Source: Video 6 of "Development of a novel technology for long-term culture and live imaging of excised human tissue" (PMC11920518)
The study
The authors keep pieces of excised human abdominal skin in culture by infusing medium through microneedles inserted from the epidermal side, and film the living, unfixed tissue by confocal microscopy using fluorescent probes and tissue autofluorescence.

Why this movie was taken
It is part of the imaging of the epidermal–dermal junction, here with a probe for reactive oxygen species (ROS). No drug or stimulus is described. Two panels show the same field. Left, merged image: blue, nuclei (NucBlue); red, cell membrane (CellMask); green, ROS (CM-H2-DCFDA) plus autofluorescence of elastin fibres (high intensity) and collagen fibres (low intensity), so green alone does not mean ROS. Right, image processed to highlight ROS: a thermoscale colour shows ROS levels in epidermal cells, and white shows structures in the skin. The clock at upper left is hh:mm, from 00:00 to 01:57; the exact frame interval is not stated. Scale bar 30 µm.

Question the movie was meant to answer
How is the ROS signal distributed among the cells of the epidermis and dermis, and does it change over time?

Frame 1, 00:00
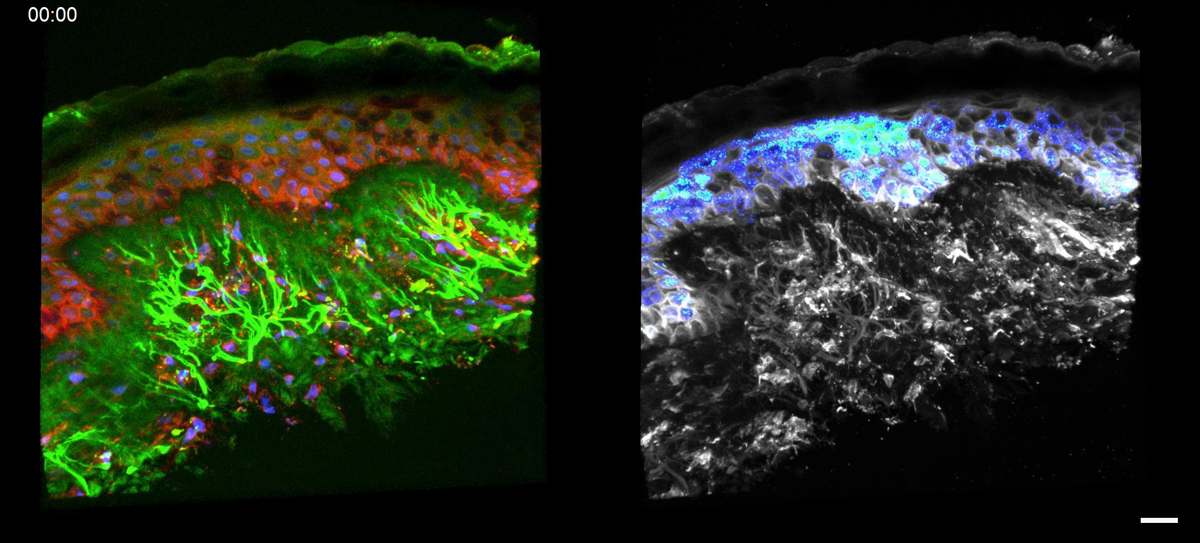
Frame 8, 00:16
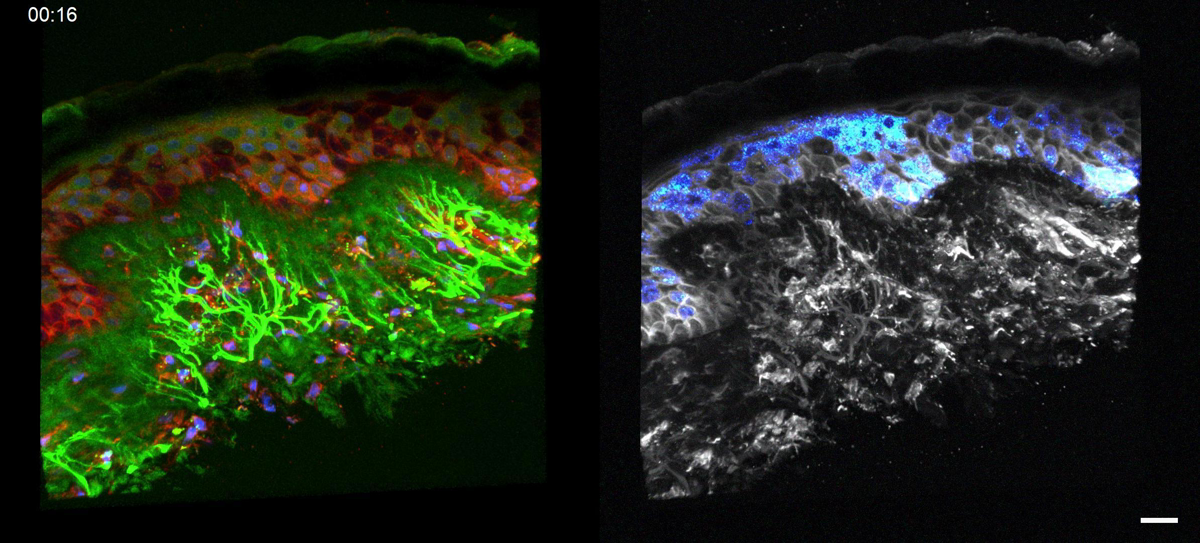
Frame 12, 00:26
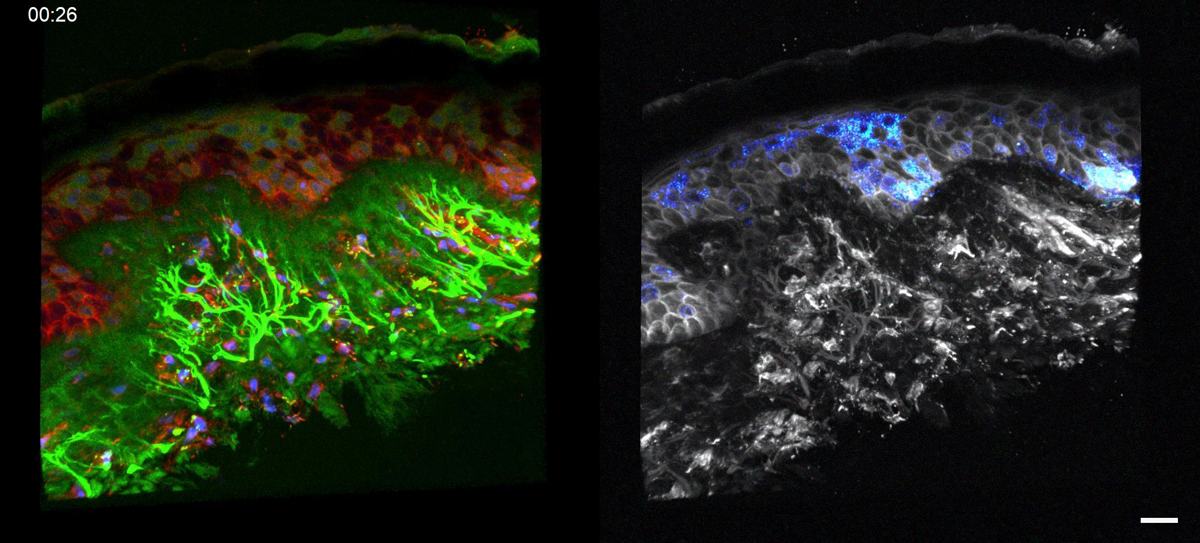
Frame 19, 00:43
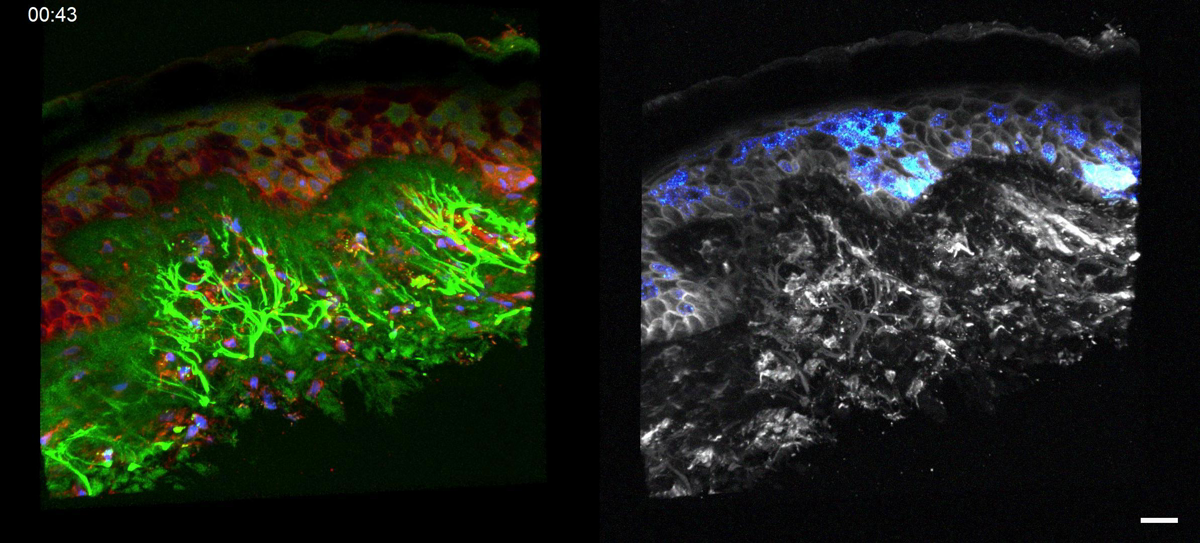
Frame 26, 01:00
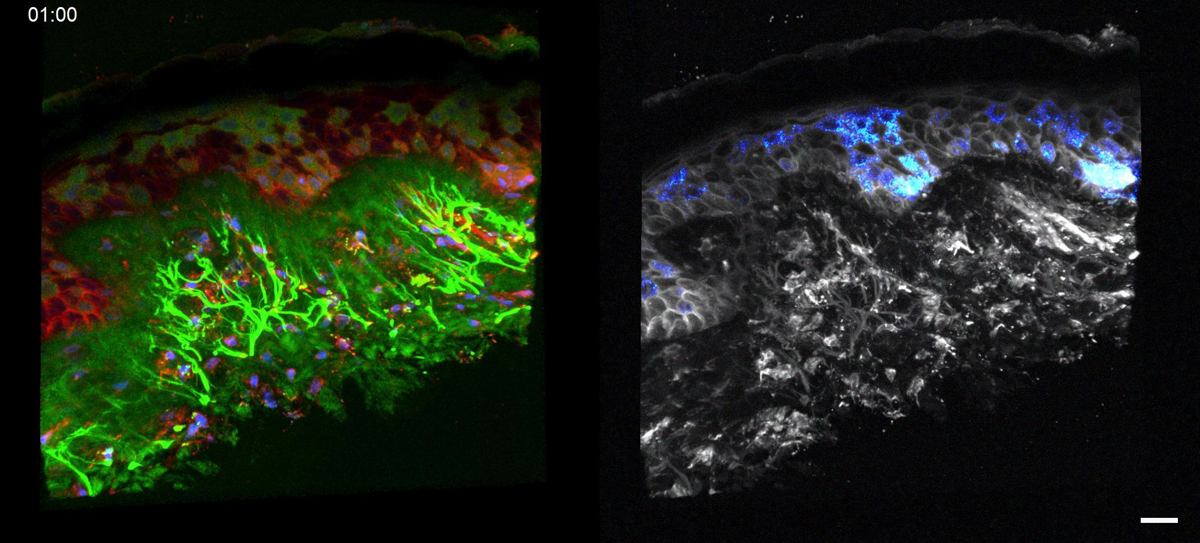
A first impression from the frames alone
Neighbouring keratinocytes lose ROS-probe signal at very different rates while their membrane label falls much less. Frames: probe signal is widespread at 00:00 and becomes a cell-by-cell mosaic by 00:16 to 00:26, with sharp borders between bright and nearly dark neighbours. My notes estimate that one dark neighbour loses about 80% of its probe but only about a quarter of its membrane label, while the angular cell beside it loses about 30% of each. Uniform bleaching or one shared focus shift does not easily explain this. Established: oxidised probe does not readily revert, chloromethyl dyes form glutathione conjugates, and some such conjugates are exported by MRP-type transporters. Inference: the movie may map differences between keratinocytes in dye export, thiol chemistry or membrane leak more than differences in ROS. The cell-by-cell pattern is not explained by the background.

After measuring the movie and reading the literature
Skin-cell dye loss may partly be tissue movement
In one movie of living skin, 32 of 94 tracked epidermal cells lost most of a ROS-dye signal while 25 kept it, but the faded cells partly brightened again at five moments when the dermis hardly changed, so rates of dye loss per cell cannot be read from it and movement through the focal plane is a likely, untested, contributor.

The tests that would settle the cause (z-stack, viability dye, export inhibitor, oxidation-insensitive dye, second ROS movie) are not available, so only the pattern is shown and every mechanism below is inferred, from one field in one movie.

Seen: keratinocytes that start about equally bright in the ROS-probe channel end up very different. Of 94 tracked cells over 24 distinct time points, 32 lost more than 65% of their green signal by about 50 min and 25 kept more than 70%. Twelve neighbour pairs with matched starts diverged; in one, the star-shaped cell kept 74% and its neighbour 15%. Uniform bleaching or one brightness curve cannot do this.

The claimed contrast with the membrane label holds only weakly. That dark neighbour lost 55% of its red, not a quarter. Red and green losses rise together across cells (rho 0.88). Nuclear label falls furthest, to 10% in lost cells, which selective export of the probe does not predict.

The loss is not one-way. At five steps, chosen because the image reverted, green rose in 25, 31, 32, 30 and 31 of 32 lost cells, while the dermal mean changed by 2.6% or less. Blue rose in 30 of 32 at the first step, but later blue rises were near the floor. The epidermal membrane pattern swung back towards frame 1 at the same times. Exported dye should not return in minutes. Movement of the epidermis through the filmed plane explains this, and also why thin nuclei vanish before thicker cells (21 of 32). I put it at about 55%.

Several results count against movement alone. The rebounds are partial: after the first half hour lost cells never regained more than 36% of their start, and the followed pairs stayed unequal. Kept cells rebound too, so an epidermis-wide brightness change is possible. The dermis still resembles frame 1 at the end (0.86), although some of its nuclei and collagen dim. Dark cells exist at 00:00, borders are sharp, and fate clusters beyond a smooth trend. Real cell-by-cell dye loss therefore stays at about 35%. Nuclear swelling, which would support it, is unproven.

None of the five other movies opened carries this probe. The paper reports the static mosaic, but I found nothing on its change. This movie should not be used to infer rates of dye loss, export or ROS change in single keratinocytes.

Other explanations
(a) Real irreversible loss of dye, cell by cell (cutting damage, light toxicity, membrane leak): about 35% as main cause, and may coexist with movement. For: sharp borders; dark cells already at 00:00; trend and discordant pairs persist through rebounds; fate clusters (Moran 0.53; 0.22 after a smooth trend is removed, 97.5% null 0.16); low early blue predicts low late green (23 vs 33 cells, medians 0.19 vs 0.71, p=3e-5), which a plane shift also predicts. Against: partial rebounds; nuclear swelling not shown (57 px vs 65 at start in 15 measurable lost nuclei).
(b) Cell-specific export or thiol chemistry (first reader): about 6%. Not testable here. Against: nuclear label falls more than probe, red falls in step, signals rebound. Pumps shared by both dyes could link blue and green, but not the rebounds.
(c) Change in ROS itself: about 2%; oxidised probe does not readily revert (established) and nuclear label falls too.
(d) Uniform bleaching or one tone curve alone: about 2%; cannot split 12 matched neighbour pairs, though it distorts sizes.

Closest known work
Nearest opened: PMC11920518, the source; same cells, static ROS differences reported. What is left is only the change with time, which I judge unsafe to read as biology. PMC9329753 (opened, passages): limits of the DCF probe; mentions uptake and export of DCF by hepatocytes; cultured cells, no tissue mosaic. PMC6294780 (opened, passages): single-cell timing of events before membrane rupture in macrophages; Hoechst-stained nuclei round and condense, whereas here nuclear signal fades and partly returns. Not opened, leads only: PMC8002045 (carboxy-DCF and MRP function, HepG2), PMC6478741 (transporters exporting assay dyes), PMC4425927 (ABCG2 in human epidermis), PMC7767734 (metabolic imaging of skin). No paper describing this mosaic loss in skin explants was found in nine searches of open papers.

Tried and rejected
Nuclear swelling: apparent rise in median area of lost nuclei (60 to 114 px) vanished when only measurable nuclei were used (57 vs 65 px). Simulated dimming gave smaller, not larger, areas (41-46 px), so the rise is not explained by dimming alone and swelling is unproven, not excluded. Early blue loss predicting later green loss was first read as cell failure; equally expected from a plane shift. Retention did not depend on distance from the basal layer (rho 0.04, p=0.73) or starting red (rho 0.14), so I do not confirm a basal bias in retention; starting green had a weak link (rho 0.24). Whole-image brightness change as the cause of rebounds: rejected, dermal mean changed 2.6% or less; an epidermis-only change is not rejected. General nuclear-dye fading in this preparation: not seen in MOESM8 and MOESM9, which differ in magnification and probes. Part of a check's printout was cut off (rebound fractions and pixel gain/loss counts), so those planned tests have no result here and are not used. Caveats: 8-bit compressed display data; epidermal pattern correlation to frame 1 falls to 0.25-0.57 by the end, so late cell identity is uncertain.

